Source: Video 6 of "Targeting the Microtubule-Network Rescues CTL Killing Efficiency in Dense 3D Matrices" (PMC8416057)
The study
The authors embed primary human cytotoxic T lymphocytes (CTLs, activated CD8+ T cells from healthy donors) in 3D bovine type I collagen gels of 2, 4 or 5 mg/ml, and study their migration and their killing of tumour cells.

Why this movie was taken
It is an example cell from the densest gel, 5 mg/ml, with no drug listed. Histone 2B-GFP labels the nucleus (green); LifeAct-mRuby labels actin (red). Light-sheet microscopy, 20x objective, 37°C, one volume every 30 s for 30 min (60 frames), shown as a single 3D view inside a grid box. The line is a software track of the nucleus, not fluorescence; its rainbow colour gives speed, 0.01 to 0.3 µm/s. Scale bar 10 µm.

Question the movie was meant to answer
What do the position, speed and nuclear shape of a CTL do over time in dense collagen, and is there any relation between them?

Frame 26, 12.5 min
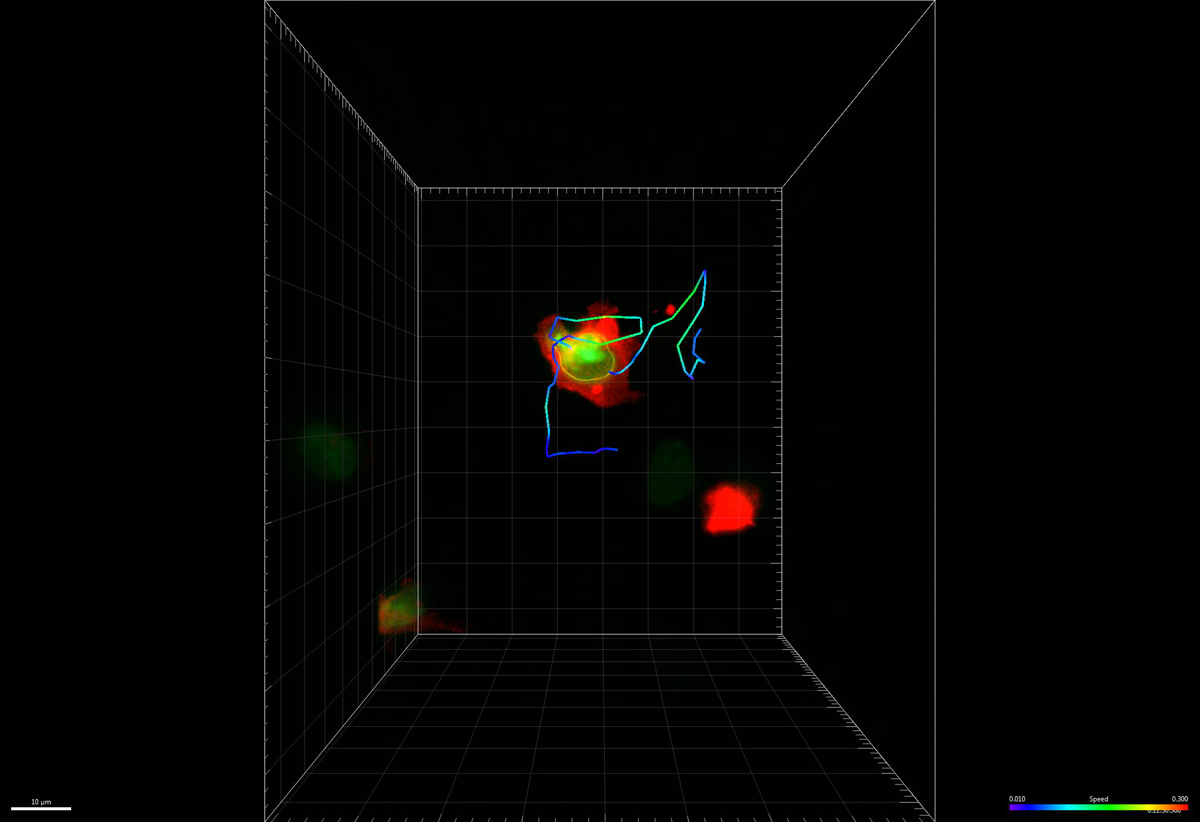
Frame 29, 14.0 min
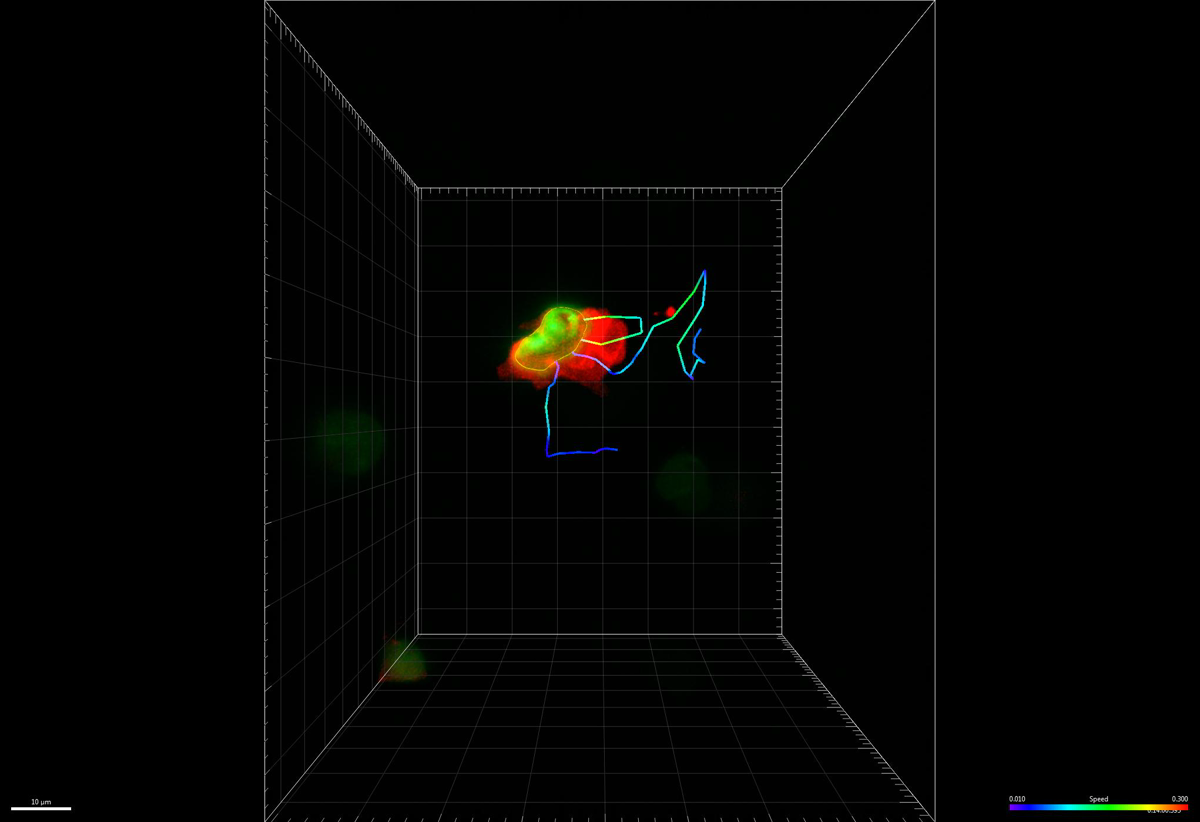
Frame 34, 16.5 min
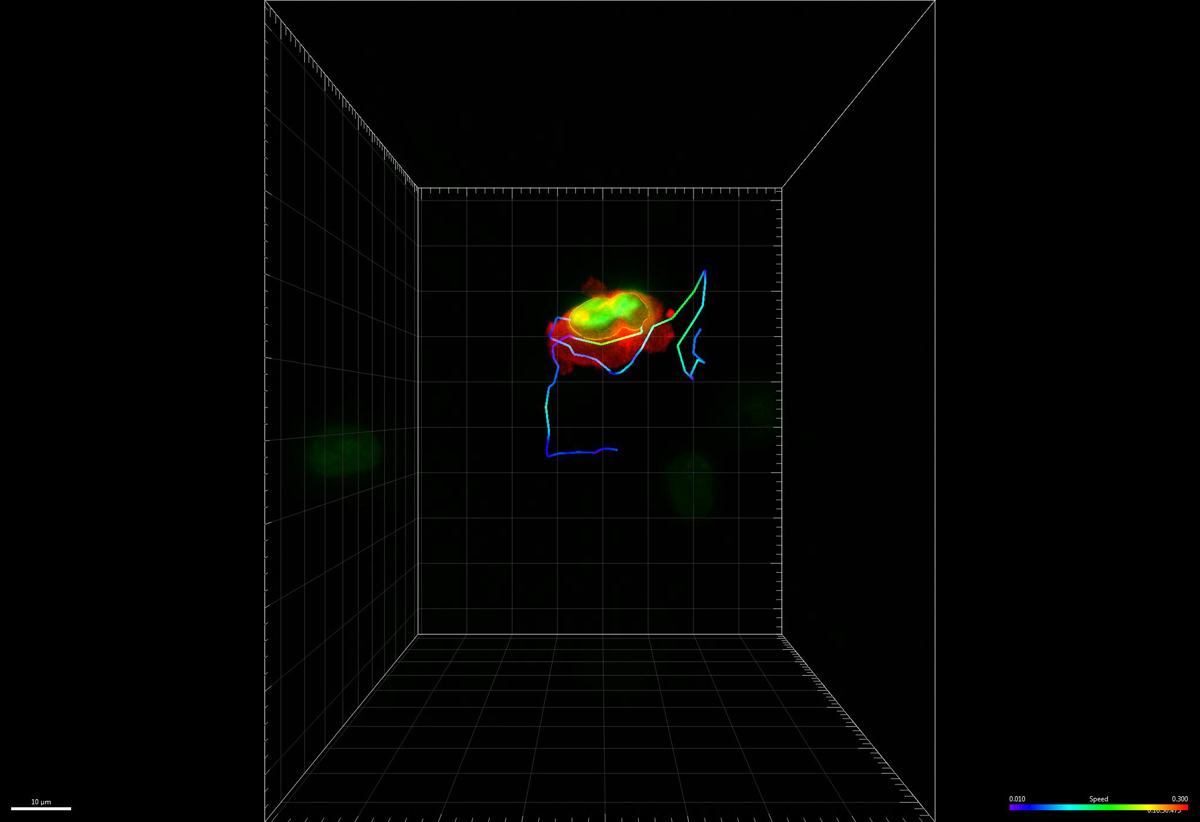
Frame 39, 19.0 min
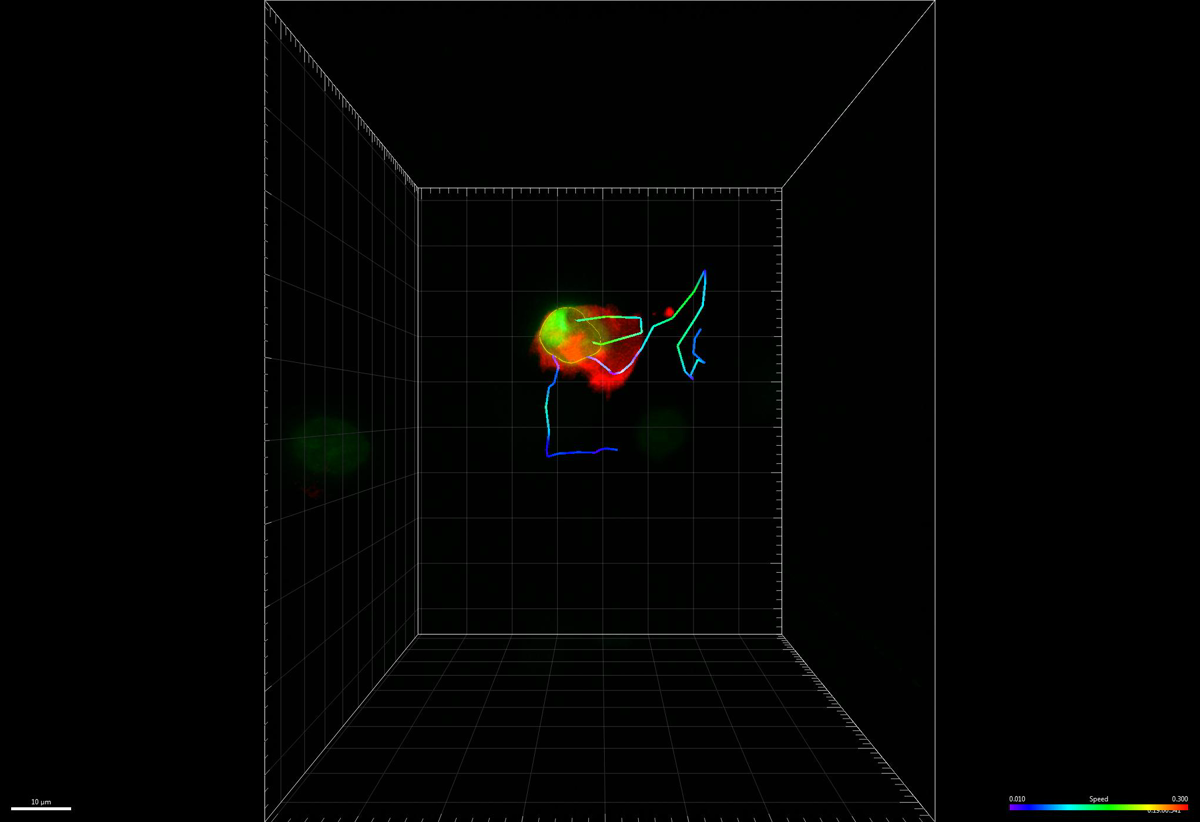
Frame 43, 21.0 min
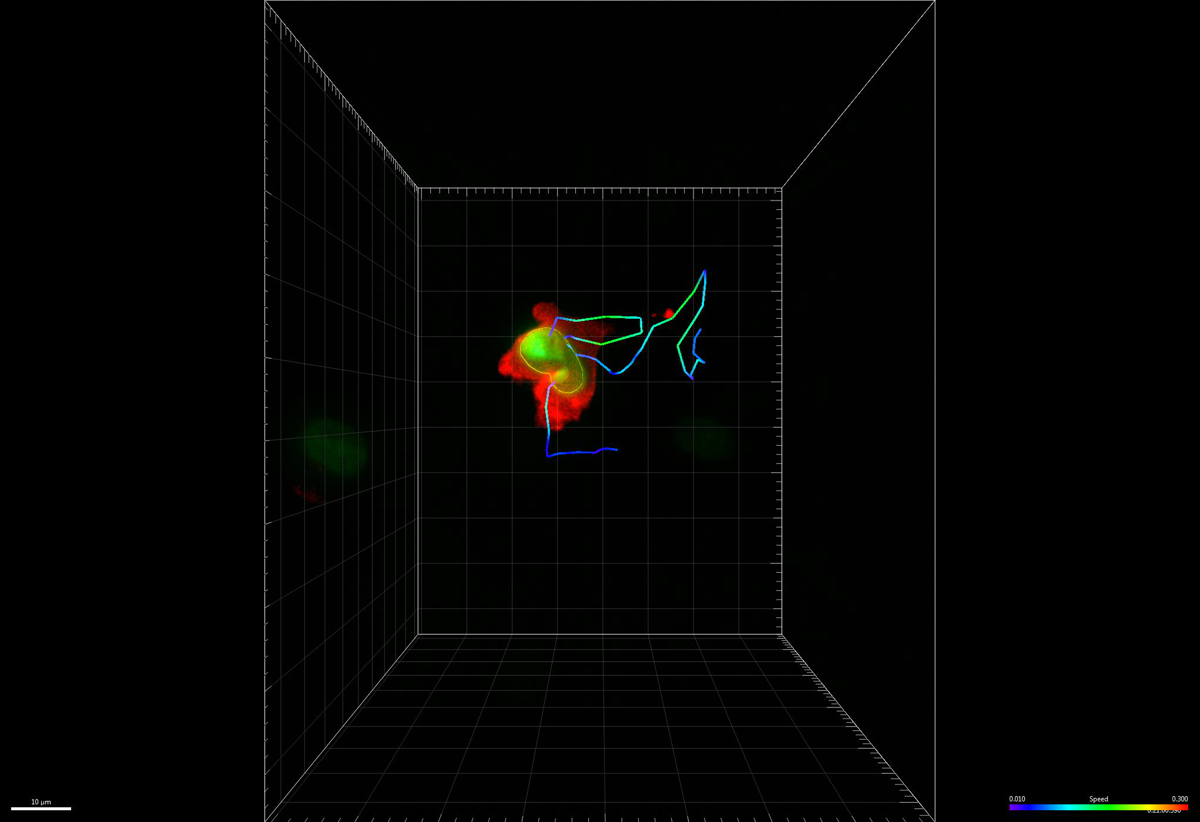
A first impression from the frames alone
The failed excursion may be an elastic return to a rear that never let go. Frames: the nucleus runs out from 16.0 min and is a dumbbell far along the route at 17.5 min. A pointed LifeAct-rich extension still reaches back to the place the nucleus left. By 18.5-19.0 min the nucleus is back at that place and compact, and its track forms a narrow closed loop. The notes treat this as a rejected pore or competing pulls. Inference: the trailing extension may have stayed anchored as a tether. The cell would then be hauled back when the front failed, making this a release failure at the rear rather than a new polarity decision. That would fit a fast return that aims at the old site, followed by a slow, rounded pause.

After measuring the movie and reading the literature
T cell nucleus goes out and comes back
In one killer T cell in collagen, the nucleus moved about 14 micrometres to one side and came back within three and a half minutes while part of the cell stayed behind, but whether that part pulled it back like an anchored tether was not tested.

What cannot be tested comes first: neither collagen, adhesion nor force is visible, depth is lost and frames are 30 s apart. Why the nucleus returned is therefore inference.

The excursion itself is real: one event in one cell. From frame 32 the nucleus of this cytotoxic T cell moves about 14 µm right, pauses as a dumbbell, and by frame 39 is compact and back within 2-5 µm of its start. A static speck rules out stage drift. At frame 36 a bright pointed actin arm reaches back to the vacated site.

The reading that the rear "never let go" fails as worded: the left edge retracted 5.7 µm early in the outward leg. It then held its horizontal position for frames 34-36, within about 0.8 µm whichever threshold is used, while its tip wandered 2-3 µm vertically. In favour of a weaker tether, the arm narrows and brightens at the turn, no left growth leads the return, and the first return step, 0.23 µm/s, is the fastest of 59. Against it, the arm is pointed in one frame only, the rear half of the nucleus lies in a different lobe, the return path runs about 4 µm below the outward path, and the nuclear and cell edges end beyond the former tip. Across the movie, a held edge with the nucleus leaving was followed by movement back to it in 2 of 5 episodes; the target event misses that strict four-frame test.

A several-lobed cell whose nucleus moves among retained lobes fits slightly more. In 2 of 2 out-and-back episodes, the outward leg entered a lobe that had been held, and the cell's centre lay on the return side at the turn. This reading also has failures: 0 of 2 return legs pass the strict held-lobe test, and at frames 54-60 cytoplasm trails by 4-5.5 µm without any return. I give it about 50%, a weakened tether about 20%.

The same search finds two out-and-back episodes here and none in Movies 4 and 5, one cell each, so density cannot be credited. Movie 7's tail simply follows.

Figure 3 of the source shows hour-glass nuclei and speed peaks, but no such excursion. Recoil after adhesion failure and retraction of competing protrusions are known in other cells. What remains is one T cell example, undecided between active retraction and tethered recoil. Imaging the tip every few seconds with labelled collagen would decide.

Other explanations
Elastic tether from a retained rear (first reader): about 20% in a weakened form. Its own three tests: (1) tip fixed: came out against. The rear retracted 5.7 µm at f32-34 and the tip shifted 2-3 µm per frame in y, although x was held for f34-36. (2) No new protrusion leading back: passed at 30 s resolution; rear actin is at its minimum at f36-37. (3) Collagen load at the tip: cannot be run. For: arm narrows and brightens at the turn (1 frame); fastest step starts the return, then slows (72, 33, 7 px from the endpoint; three points cannot separate elastic from active pulling). Against: nucleus returned off the arm's axis; nuclear edge (542, 538) and cell edge (536, 530) passed the former tip (546) at f38-39. Held edge with nucleus leaving, whole main movie: about 5 episodes (f4, f23, f27-28, f48, f50-53; the last two overlap in time); 2 of 5 were followed by movement back to that edge, 3 of 5 were not. The target event itself fails that strict 4-frame test. So a held rear does not predict return.
New polarity decision with a new protrusion at the old site leading back: about 15%. Not seen before the return; a protrusion shorter than 30 s, or one hidden in depth, could be missed.
Projection effect on the arm, with a real excursion: about 10%. The arm could be another lobe seen edge-on in one frame.
Drift or tracking artefact for the excursion itself: under 5% (fixed dot; nucleus visible in the green channel).

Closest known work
Nearest, PMC6414652 (opened by keyword): mesenchymal cells stretch the matrix, an adhesion fails and they recoil; cells with bidirectional extensions recoil in either direction; a similar mode is shown in collagen. Same: elastic recoil toward the end that held. Differs: fibroblast-type cells, load measured.
PMC7265309 (opened by keyword): dendritic cells extend into several channels, retract all but one, and entangle when retraction fails. Same: competing lobes resolved by contraction. Differs: microchannels; no nuclear return in the passages read.
PMC6627020 (opened by keyword): nuclear recoil gives speed peaks in HT1080 cells in collagen; the authors leave open the link to rear detachment and to immune responses. Differs: recoil drives forward passage.
Abstract only, not opened: PMC6863396 and PMC9395190, PMC12307229.
Left as new: one T cell example of a nuclear return with a briefly held, thin rear arm; no new mechanism is shown.

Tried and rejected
Stage drift: rejected by a fixed dot. New left protrusion leading the return: not seen at 30 s. 'Fast return proves elasticity': first return step is the maximum, but 0.198 µm/s occurs at f15 and three decay points cannot discriminate. Held edge predicts return: 2 of 5 in the main movie. Movie 5 gives many held-edge windows, with one group returning over 5 µm (f31, 7.7-9.4 µm), which by eye is the dumbbell nucleus escaping forward; Movie 4 gives one window, return 3.9 µm. Automated centroid 'returns' in Movie 7 were judged segmentation flicker from sampled positions and by eye, and were not used; this was not separately verified. The first run on Movies 4/5 failed from a wrong crop and was redone. Not run: 3D tip tracking, collagen displacement, laser cut or myosin inhibition; none is possible from a rendered movie.

